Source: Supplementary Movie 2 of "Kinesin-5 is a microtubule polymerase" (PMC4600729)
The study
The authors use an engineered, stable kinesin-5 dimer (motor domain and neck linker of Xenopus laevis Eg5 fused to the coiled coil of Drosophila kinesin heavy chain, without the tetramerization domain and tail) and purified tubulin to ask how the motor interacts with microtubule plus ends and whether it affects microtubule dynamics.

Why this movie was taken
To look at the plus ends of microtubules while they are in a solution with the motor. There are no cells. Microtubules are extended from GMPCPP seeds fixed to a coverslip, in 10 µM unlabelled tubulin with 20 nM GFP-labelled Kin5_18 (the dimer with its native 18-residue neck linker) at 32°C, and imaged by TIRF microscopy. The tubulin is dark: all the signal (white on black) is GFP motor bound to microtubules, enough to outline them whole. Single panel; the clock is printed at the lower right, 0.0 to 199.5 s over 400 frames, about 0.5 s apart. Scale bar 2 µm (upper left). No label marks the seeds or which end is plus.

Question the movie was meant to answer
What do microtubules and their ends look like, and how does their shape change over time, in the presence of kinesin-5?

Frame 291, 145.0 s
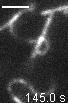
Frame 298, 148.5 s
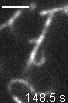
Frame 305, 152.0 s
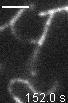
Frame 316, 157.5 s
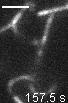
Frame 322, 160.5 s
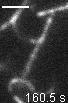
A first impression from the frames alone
A split end may heal by zippering: the coil's root runs outward along a straight arm that already exists. Seen: a straight arm about 2 µm long runs past the ring well before the release (123-144 s). From 145 s the coil's root moves outward along that arm. At 148.5 s the remaining hook still curls the same way as the original hook at about 34 s, and the straight arm continues faintly beyond the root. By 150.5-152 s the hook is used up and one straight extension of similar length is left. It never recoils in the last 48 s. Inference: free unrolling would open the curl from its tip. Two protofilament groups rejoining side by side would instead move the split point outward and consume the hook from its root, which fits better. It also explains why the final extension can be longer than the ring's contour, a problem my summary left open. The root moves at about 0.2 µm/s, faster than Eg5 steps, so lateral bonding or stored strain would have to drive it. If true, curved split ends are repairable growth intermediates and not dead ends.

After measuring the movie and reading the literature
Split microtubule end rejoins along its straight half
In one filmed case, the curled half of a split growing microtubule end disappears as its base runs out along the straight half within about six seconds, an event the authors already show and call annealing and zippering.

What speaks against full healing comes first. Of three split branches I could follow in this paper's movies, one closes. The opened loop in Movie 3 stays split to the end, and a side branch remains at the focal split point at 199.5 s. No protofilament count or height-insensitive signal exists here, so the bonding itself is untested.

The one closing event is real. A stem ends in a tight ring and a straight arm. The arm is in place long before the release and swings from 134° to about 122°. The ring then travels along it: 0.34-0.37 µm in one half-second, a pause of about a second, and a second run, well above the fit noise. Stem features stay put and no frames repeat. At 148.5-149.5 s the faint arm continues past the root while the hook curls away on the other side and shortens to a dot. Free unrolling is therefore unlikely.

The length test gives a mixed answer. From 149.5 to 151 s the root gains 7.8 px while the hook loses 9.4 px, as closing from the root requires. In the preceding 1.5 s the hook loses 15 px for 4.5 px of advance, and the ring's upper-right arc vanishes within one frame. About 0.8 µm goes missing, roughly six times faster than the shortening reported with this motor, so breakage or tilt out of the TIRF field is more likely than ordinary shrinkage. An intensity step moves outward with the root, but the whole arm then dims together, and the settled arm shows no lasting doubling. A sliding fragment, or bundling of two fuller microtubules, remains possible.

The source paper shows this event in Fig. 3f, with the arm visible beyond the hook, and says the second branch straightens and anneals. Its text uses "zipper up" and proposes bundles closing into a cylinder. Its Fig. 7 model stops at bundle formation. Aher et al. measured 25% less tubulin in such curls and found that with the dimer alone they typically depolymerize, while with CLASP they become several straight microtubules. That supports partial walls and suggests rejoining is not the usual fate.

What is added is small: bursts, a length balance that holds only late, no lasting intensity gain, and a side branch left behind, all from one event. The reader rediscovered the authors' own interpretation; the wider claim that split ends are repairable intermediates rests on one case.

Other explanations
1. The curl, or a J-shaped broken fragment, slides out along an intact arm and leaves (about 20%). For: a bright short segment beside the root at frames 298-299, sudden loss of contour, no lasting intensity gain, an end dot that fades by 152.5 s. Against: no trailing edge moves out in sequence; the arm dims everywhere at once.
2. Two near-complete microtubules become bundled side by side (about 20%). For: ring (66) and arm (65) each reach about 0.7 of stem (90), so together they exceed one stem. Against: both leave one stem end, and the dimer lacks the tetramer and tail parts used for cross-linking.
3. Free unrolling with no role for the arm (about 5%). Against: the arm runs past the root and the hook stays curled.
The early contour loss is about 0.5 µm/s against 79 nm/s shortening with this motor, so ordinary shortening alone is too slow; breakage or tilt out of the TIRF field fits better, and I cannot separate these two.
Drift, duplicate frames and display artefact are excluded. Height change is real and confounds every intensity test.

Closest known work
PMC4600729 (source; passages, Figs 2, 3, 7 and supplement opened): same event, same interpretation. Left as new: speed, bursts, the failed length balance, no lasting intensity gain, the remaining side branch.
PMC7280784 (Aher et al. 2020; passages opened): same type of kinesin-5 dimer with labelled tubulin. Curled ends carry 25% less tubulin than straight lattice; with the dimer alone curls were transient and typically depolymerized; with CLASP2α or TOG2-S they became multiple straight microtubules. No root-first rejoining in the passages read.
PMC12146719 (2025; passages opened): simulation and cryo-tomography of bent protofilaments clustering before straightening; similar in principle, without the motor and at smaller scale.
PMC6035287 (abstract only): CLASP suppresses catastrophes.
PMC5175155 (abstract only): kinesin-1 splits microtubules into protofilament bundles, the reverse direction.

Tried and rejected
- Kymograph along a straight line and a tracked ridge: the step appears but does not persist because the arm lifts.
- Ring fit after frame 297 fails once the ring opens (frame 298 score 28, wrong place); the hook was measured by hand-seeded paths with jitter.
- Arm growth rate to predict final length: two thresholds disagree (21 and 11 nm/s) and the reading saturates at 3.67 µm after 160 s; not used.
- Trailing edge of a sliding fragment: none clear.
- Shed fragment in the field to the right after frame 297: none seen.
- Movie 3 as a repeat: the split does not close.

